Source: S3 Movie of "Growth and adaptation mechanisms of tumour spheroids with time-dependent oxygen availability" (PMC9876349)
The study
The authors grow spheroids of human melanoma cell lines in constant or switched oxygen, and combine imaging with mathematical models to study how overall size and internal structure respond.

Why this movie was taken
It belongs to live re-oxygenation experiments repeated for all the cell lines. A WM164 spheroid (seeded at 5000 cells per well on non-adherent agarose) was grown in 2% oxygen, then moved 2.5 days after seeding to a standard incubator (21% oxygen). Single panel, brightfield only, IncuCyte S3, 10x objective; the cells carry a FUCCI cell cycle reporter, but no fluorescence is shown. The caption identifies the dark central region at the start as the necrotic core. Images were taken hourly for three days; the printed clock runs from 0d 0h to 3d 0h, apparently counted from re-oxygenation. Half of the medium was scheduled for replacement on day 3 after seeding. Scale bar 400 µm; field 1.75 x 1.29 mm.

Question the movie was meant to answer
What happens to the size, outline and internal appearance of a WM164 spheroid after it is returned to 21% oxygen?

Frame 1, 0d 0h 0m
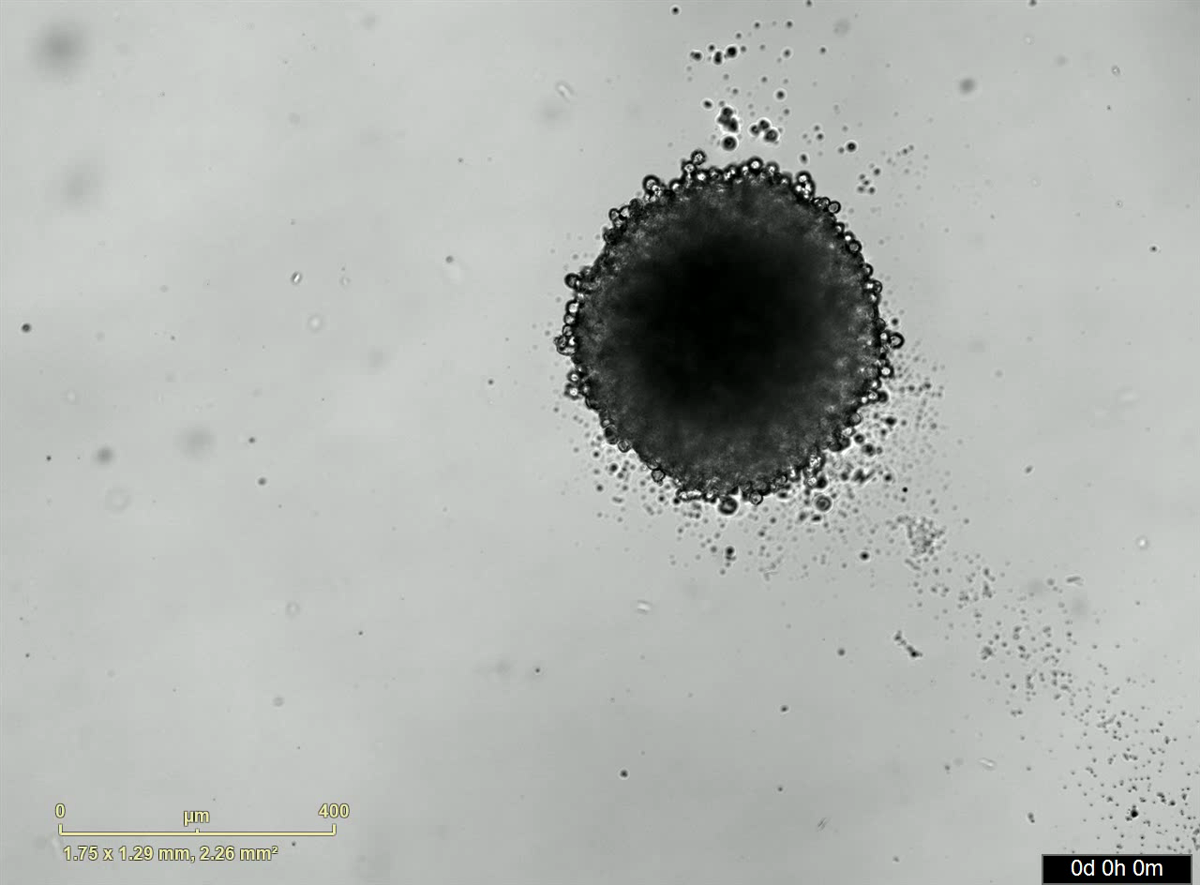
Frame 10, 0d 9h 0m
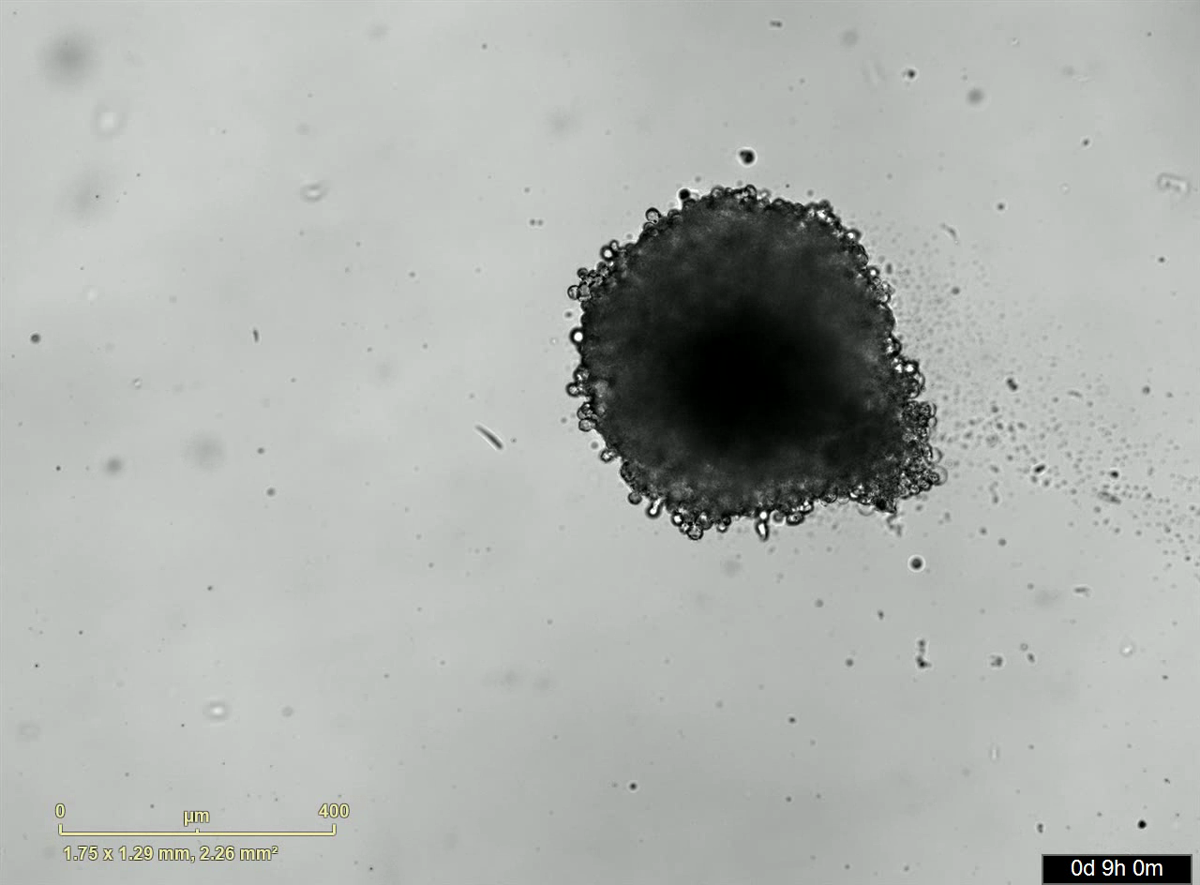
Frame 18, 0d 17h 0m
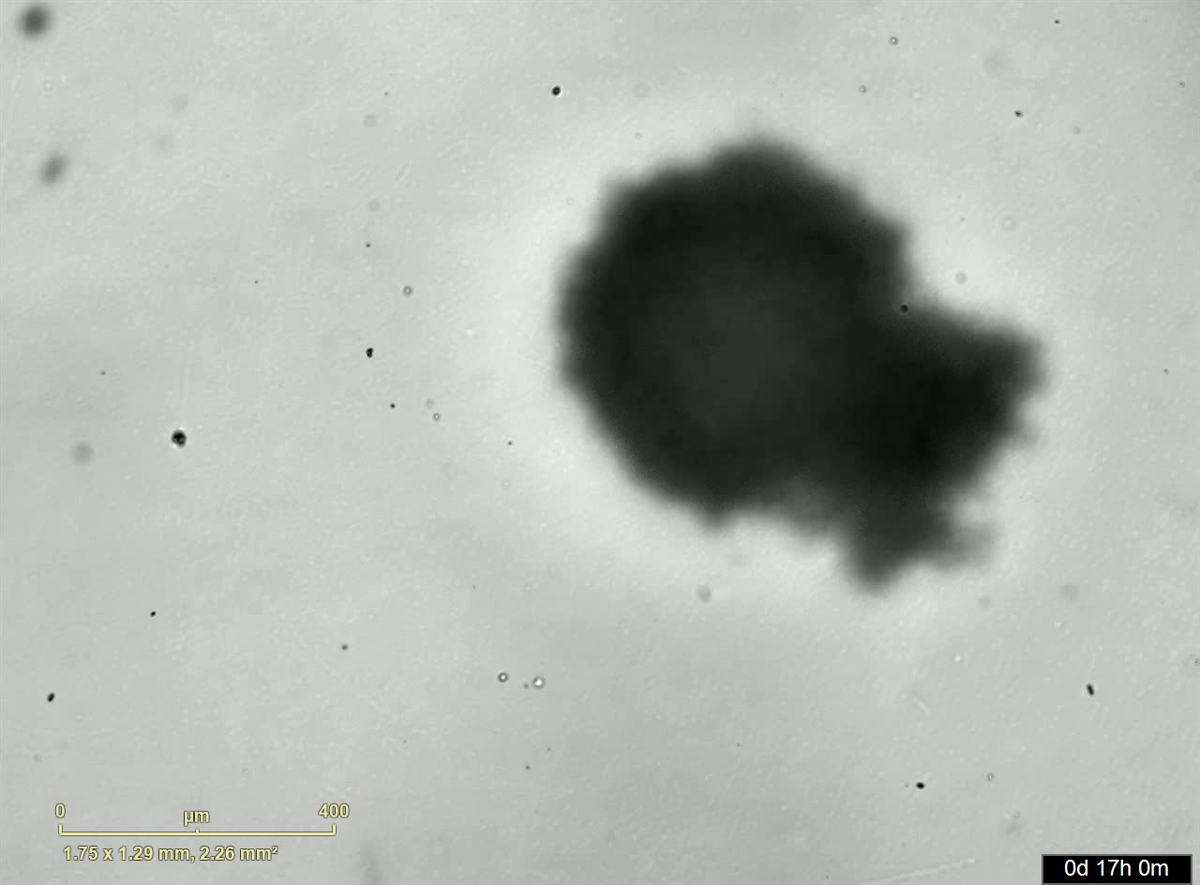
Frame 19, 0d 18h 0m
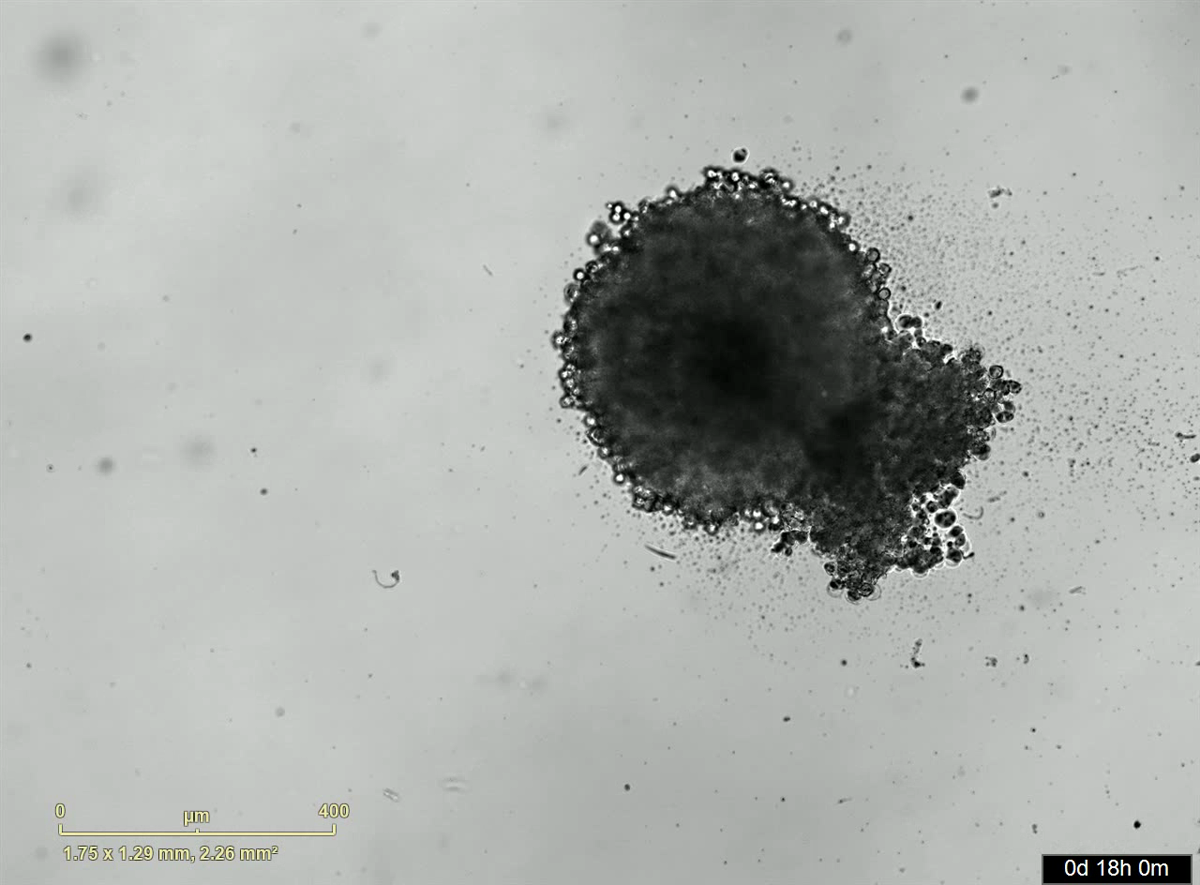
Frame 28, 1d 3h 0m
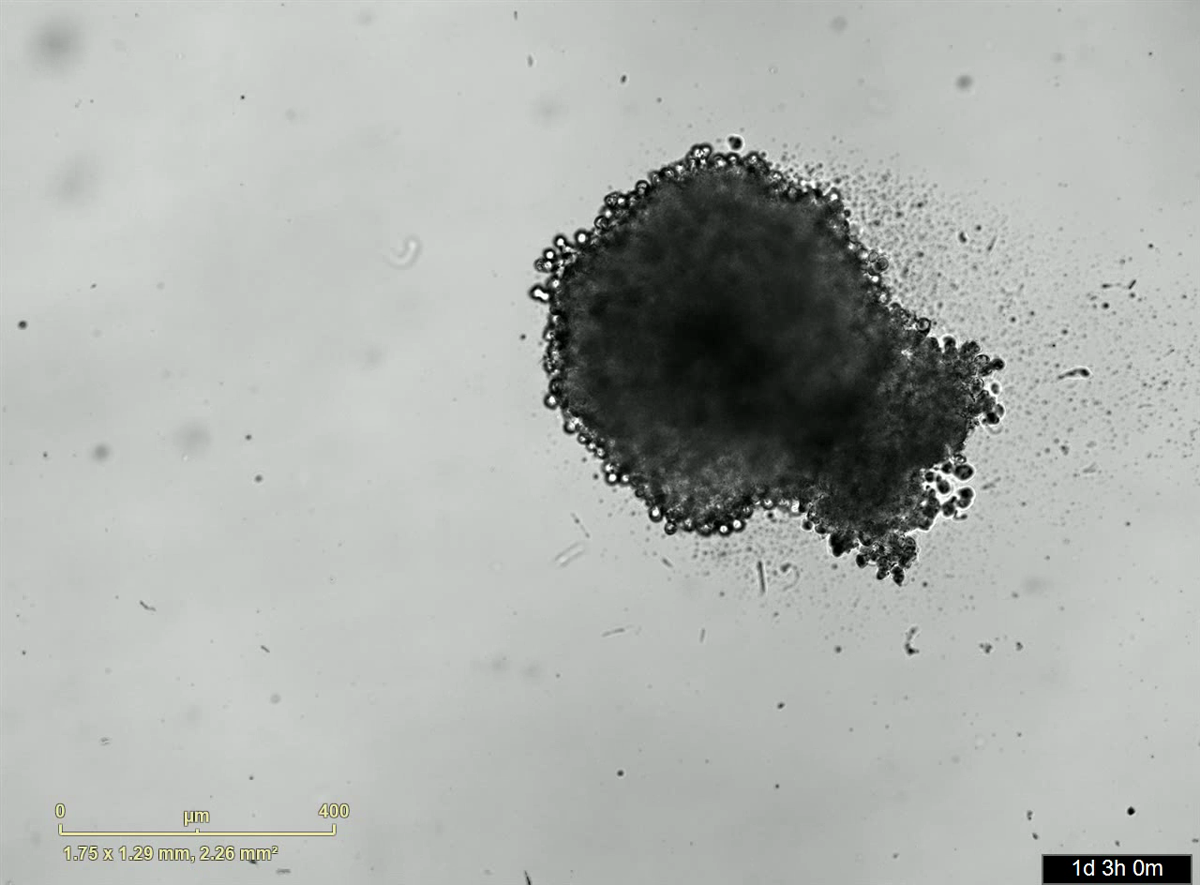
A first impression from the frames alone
The rim opens once and the core escapes within hours of re-oxygenation. Seen: the outline is near-circular at frame 9. By frame 10 a granular mass bulges from one side, and by about frame 13 it reaches roughly 200 µm beyond the rim while the opaque centre pales and narrows. It then stalls, and no second breach appears. Established: division cannot make this much tissue in an hour, so existing material must have moved. Inference: a cohesive living shell under tension, or a swelling core, ruptured at a weak point, as when a pressurised shell releases its contents. The background predicts changes in size and internal structure but not mechanical failure. If common, expulsion removes necrotic volume by a route that diffusion and clearance models of spheroid structure do not include.

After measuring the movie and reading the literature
Tumour ball ejects its core after oxygen returns
About nine hours after this one melanoma cell ball was moved from low to normal oxygen, a clump broke out through one side within three hours as its dark middle paled, an event the authors describe in the movie's caption and for which one of their reviewers had already suggested bursting.

What cannot be tested comes first. Brightfield gives no depth, no viability and no force, and no live WM164 control at constant oxygen is shown. Whether the rim tore, what drove the exit, and whether oxygen caused it all remain open.

What is seen, in one of one WM164 movies, is clear. The spheroid stays round with an opaque centre for eight hours in 21% oxygen. At 9 h a granular lobe appears at the lower right; by 12 h it reaches about 175-230 um beyond the rim and then stalls. Meanwhile the centre pales and near-black pixels fall from 6659 to 250. Some dark centre remains and it darkens again later, so 'the core escapes' should read 'part of the core leaves'.

The dark core moved along the future exit axis before the breach, from -29 um at frame 5 to +2 um at frame 9, in all outline and threshold choices tried. It was only centred, not against the rim, when the lobe appeared, and a tilt of the whole body could contribute. Body shrinkage is 4% by circle fit but 1-3% by inscribed radius, so it supports pressure release only weakly.

Settled debris is unmoved at frames 8-11, so handling is unlikely. A rolling hidden aggregate is disfavoured, not excluded: the rotation test passes its positive control and shows no large in-plane turn between frames 9 and 10, but cannot judge the next hour or out-of-plane rolling. About six of eight WM164 wells show a one-sided mass between 8 and 16 h, against none of eight WM793b wells. S1 (WM983b) shows slow exit; S2 none.

Evidence against the 'necrotic core' label: WM164 confocal sections after two days in hypoxia have FUCCI-positive cells throughout and almost no necrotic radius. Sections after switching at day 2 or 4 show no clear expelled mass. Three of four normoxia spheroids on day 3 are pointed or lobed, so irregular shape alone does not need re-oxygenation.

The source paper already reports the event in the S3 caption, text, Text F and Fig R. Its published response to reviewers also contains the proposed mechanism: Reviewer 1 suggests lysed core cells and unbalanced pressures make the spheroid burst, and the authors do not test it. Searches found no other report. Only the hour-scale timing and pre-breach drift in one spheroid are left as new.

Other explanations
1) Hidden aggregate rolled into view (about 0.1). Optical density would also be conserved. Rim-texture test now has a positive control: frame 9 turned by 8, 20 or 40 degrees was recovered to within 1 degree. Frames 9-10 give a broad, weak peak at about -2 to -6.5 degrees, so no large in-plane turn there; 10-11 gave only 0.28 with close second peaks, and out-of-plane rolling is untested. A tilt could also mimic the core drift. Against: core pales, lobe enlarges over 3 h, siblings do the same.
2) Living rim cells loosened or moved out (about 0.1). For: rounded cells. Against: would not pale the core.
3) Handling or medium change. Against: debris unmoved; a published reviewer comment raises media disturbance in general.
4) Unrelated to re-oxygenation, WM164 being irregular. For: 3 of 4 day-3 normoxia confocal spheroids pointed or lobed; an earlier paper notes WM164 lacks spherical symmetry. Against: authors state spheroids stay roughly spherical in normoxia and hypoxia; WM793b same switch 0 of 8 by eye, but that is another cell line. Open.
5) Focus artefact: rejected; only frame 18 is blurred.

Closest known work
PMC9876349 (opened): nearest; same event in the same movie, bursting raised in its review file. Left as new: only hour-scale timing and pre-breach core drift in one WM164 spheroid.
PMC8786869 (opened, passages): same cell lines, WM164 lack of spherical symmetry; no core exit in the passages read.
PMC7455028 (abstract opening only): rim-to-core cell flow, opposite direction, no expulsion.
PMC5290143 (abstract opening only): pressure rises toward the core of compressed spheroids; no rupture.
PMC6364585 (abstract opening only): simulated sorting by tension and adhesion.
Sutherland's spheroid splitting work: known only through the reviewer's comment, not opened.
Searches found no other report of core exit.

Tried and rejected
My 4% shrinkage claim: weakened to 1-4% because the inscribed radius gives less. My claim that the core was at the exit side before the breach: corrected, it was only centred by frame 9. Rotation test: positive control passed, but it does not resolve frames 10-11 or out-of-plane rolling. Speck-correlation test for disturbance: too low in all frames, replaced by settled debris. Second breach at frame 29: rejected as a turned plate. Optical-density balance: indicative only.

